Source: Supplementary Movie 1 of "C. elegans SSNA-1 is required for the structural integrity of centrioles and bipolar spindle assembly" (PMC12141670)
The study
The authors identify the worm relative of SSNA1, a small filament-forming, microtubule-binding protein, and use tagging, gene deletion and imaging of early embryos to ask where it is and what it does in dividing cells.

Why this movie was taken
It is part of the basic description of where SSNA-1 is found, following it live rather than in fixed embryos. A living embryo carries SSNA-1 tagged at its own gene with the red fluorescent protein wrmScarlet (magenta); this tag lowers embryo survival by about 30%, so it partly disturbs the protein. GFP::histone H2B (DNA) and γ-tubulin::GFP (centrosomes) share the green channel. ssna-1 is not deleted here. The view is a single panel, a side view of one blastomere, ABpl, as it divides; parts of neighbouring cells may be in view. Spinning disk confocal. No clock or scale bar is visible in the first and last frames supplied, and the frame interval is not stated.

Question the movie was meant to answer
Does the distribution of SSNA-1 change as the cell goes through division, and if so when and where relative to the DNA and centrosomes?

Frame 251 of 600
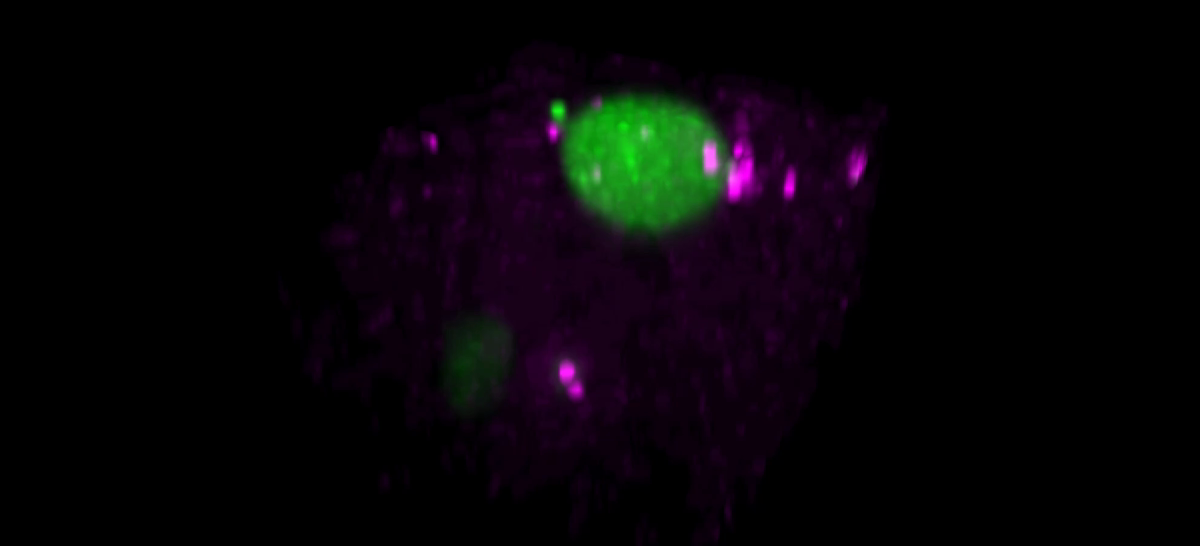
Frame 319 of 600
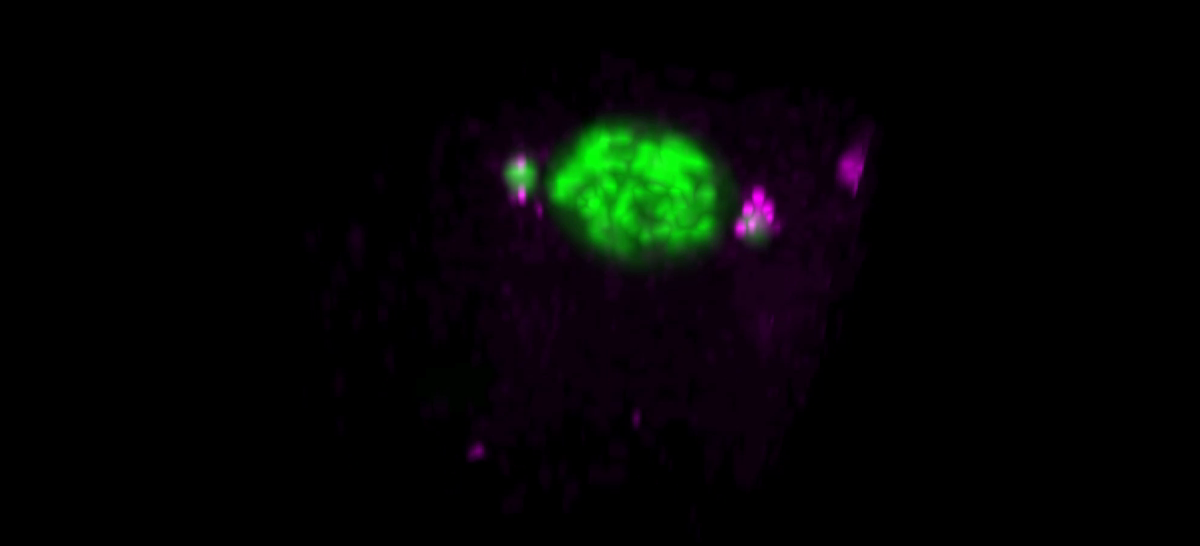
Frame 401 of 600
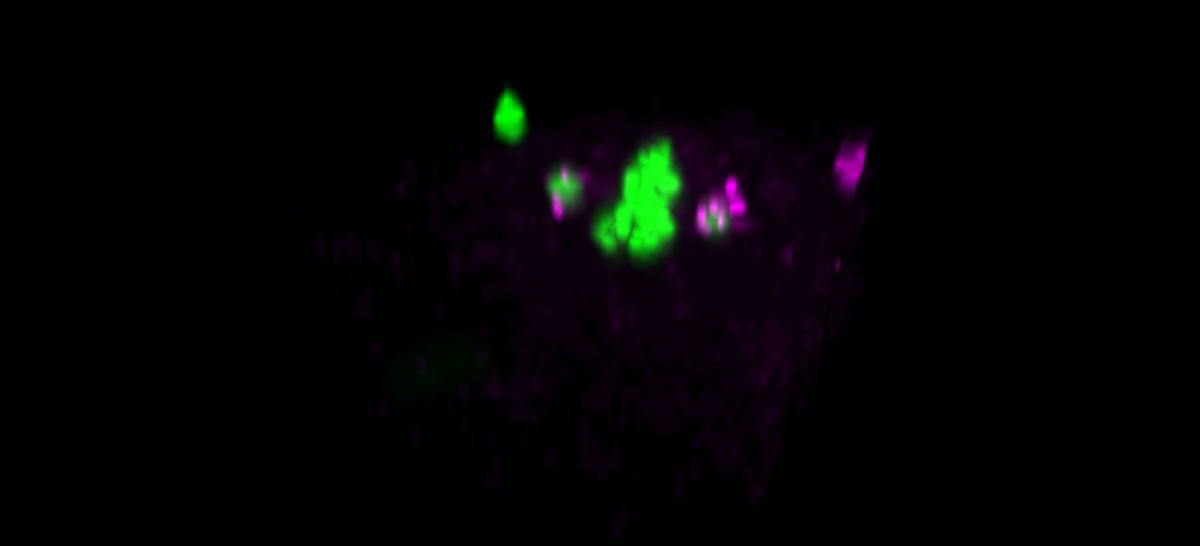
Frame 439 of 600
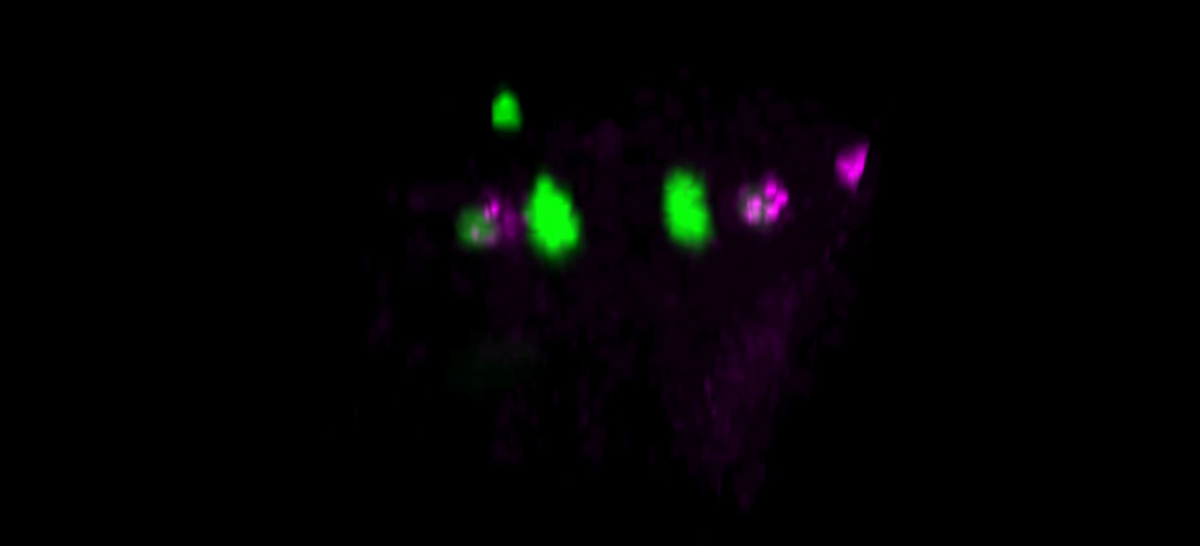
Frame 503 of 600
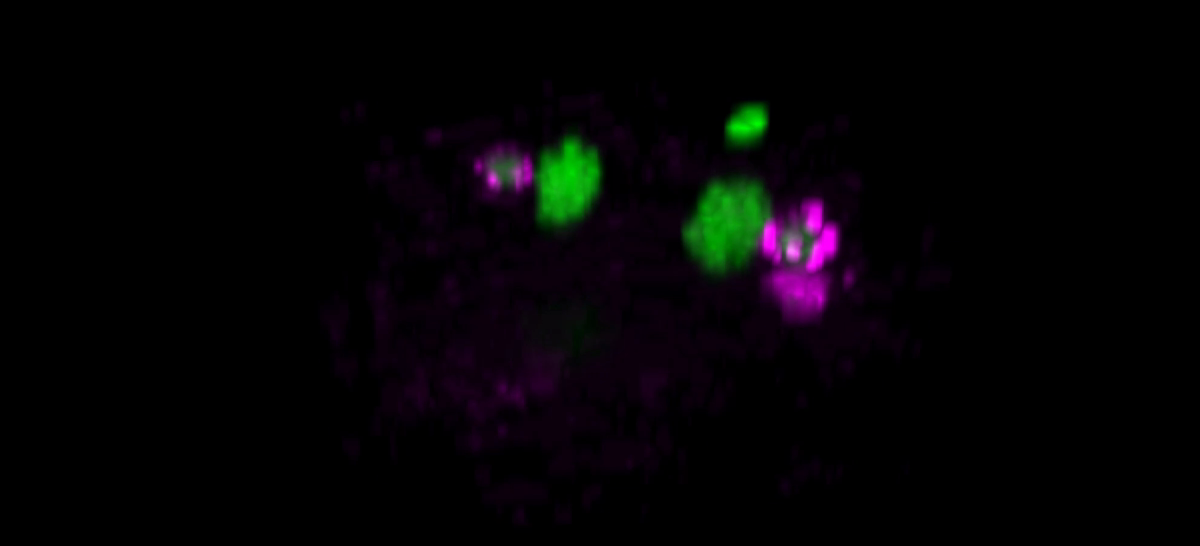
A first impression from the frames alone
The two poles carry unequal SSNA-1, opposite to their γ-tubulin before anaphase. Seen: from prophase one pole is wrapped in many bright SSNA-1 puncta and the other has only a few, yet the SSNA-1-poor pole has the rounder, stronger γ-tubulin body through prometaphase. The inequality persists in anaphase and in every view of the final rotation, so viewing angle does not create it. Established: the two centrosomes of a cell differ in centriole age, and matrix size usually sets how much client protein is recruited. Inference: SSNA-1 load may follow centriole age or inherited satellites rather than matrix size. The pole that stays near the old cluster is the rich one, and the pole that moves round the nucleus is the poor one, so inheritance by position is also possible.

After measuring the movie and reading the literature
One spindle pole carries more SSNA-1 satellites
In the one dividing worm embryo cell filmed, the pole beside the old cluster of SSNA-1 granules carried roughly one and a half to two and a half times as much SSNA-1 as the other pole once both had formed, while the other pole looked richer in γ-tubulin only until anaphase.

This report rests on one cell, and the tests that would settle cause (marked satellites, a centriole-age marker, many sister-pole pairs) cannot be run on this movie.

What is seen: the two spindle poles of this ABpl cell carry unequal SSNA-1. The pole beside the old cluster is richer at 9 of 9 time points and in 36 of 36 combinations of time point and circle size. It is five to ninefold at first, then about 1.2-2.6 depending on time and method. The spin shows one time point only, but all 15 views measured keep the sign. Depth does not explain it: the vertical order of the poles reverses by telophase and the SSNA-1 order does not.

What went against the first reading: the contrast between many puncta and few disappears from metaphase on, when counts are equal and only brightness differs. The γ-tubulin half is fragile. The poor pole has more γ-tubulin in 7 of 7 time points up to anaphase, but the order flips in telophase, the ratio follows vertical position, and sister chromatin is also dimmer on the rich side. An inverse rule is not shown.

What is inferred: SSNA-1 starts as a cluster at the previous centrosome and 68-99% of it stays on that side before both poles are distinct. Scattered SSNA-1 then disappears as the poor pole fills. Carry-over by position is the simplest account of the start. It does not account for the end: with nothing left to collect, both poles brighten by telophase and the rich one gains more. A lasting difference between the centrosomes, including age, therefore stays open, with no direct evidence for it; worms lack a marker for older centrioles.

The source paper prints this cell in Fig. 2E without remarking on the inequality in the passages found. Its fixed embryos, by eye, are mixed: one AB metaphase is strongly unequal, other pairs look near equal. That does not support a fixed rule.

The nearest result I opened is Pcm1, a vertebrate satellite protein that is richer at the mother centrosome in neural progenitors. What remains new is small: the same kind of inequality for SSNA-1 in one worm cell, with a harmful tag. The authors' own mutant suggests satellite SSNA-1 is not essential. Scoring sister poles in their 40 imaged embryos, against where the old cluster lay, is the next test.

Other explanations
1. A lasting difference between the centrosomes, such as centriole age (about 20%). For: late addition is also R-biased; Pcm1 follows the mother centrosome in neural progenitors. Against: no age marker, and starting position already differs. 
2. The two poles are out of step (about 10%; can coexist). For: far-pole γ-tubulin visible by f182, R distinct only by f242-272; γ-tubulin reverses in telophase even after chromatin correction. Against: nucleus overlaps R early; SSNA-1 never reverses in 9 time points. 
3. Depth, perspective or rendering (about 5% for SSNA-1; about 35% as a major part of the γ-tubulin difference). For: checks as listed under observation. Against for SSNA-1: pole order in depth reverses without a change of sign; 15 of 15 spin views agree. 
4. wrmScarlet tag as sole cause (about 5%). For: viability loss. Against: one AB metaphase with the harmless SPOT tag is also unequal; other SPOT pairs look near equal, so this is weak.

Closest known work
Nearest opened: PMC12663461 (passages): Pcm1, a vertebrate satellite protein, is unequal round the two γ-tubulin centrosomes of zebrafish radial glia and human progenitors, on the Cep83+ mother centrosome when marked. Same: unequal satellite protein at sister poles. Differs: species, protein, fate-asymmetric divisions, age marker. Left as new: such an inequality for SSNA-1 in a worm blastomere, with a link to where the old cluster lay, in one cell. 
PMC12141670 (source, opened in passages): prints the cell, does not remark on it. 
PMC10158834 (opened, passages): sperm centrioles segregate stochastically in 4-cell worm embryos; no marker tells older from younger centrioles; satellites not measured in passages read. 
PMC12350680 and PMC12599939 (opened, passages): SSNA-1 satellites and SAS-1/SSNA-1; no pole comparison found. 
PMC7433902, PMC4579388, PMC11722412: abstracts only.

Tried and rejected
Red bleed-through as the source of γ-tubulin: 1-2% only. Viewing angle: 15 of 15 spin views keep the sign. Depth for SSNA-1: pole order reverses, sign does not; the spin itself turns roughly about the optical axis and cannot test depth. Circle size and background: sign holds 36 of 36, size does not. Bleaching: red cytoplasm falls 73 to 9, so only same-frame ratios are firm and changes over time in raw sums are less so. Puncta count as the measure: fails from f422. Measuring printed figures: files not in the sandbox. Counting 600 frames or spin views as repeats: rejected.

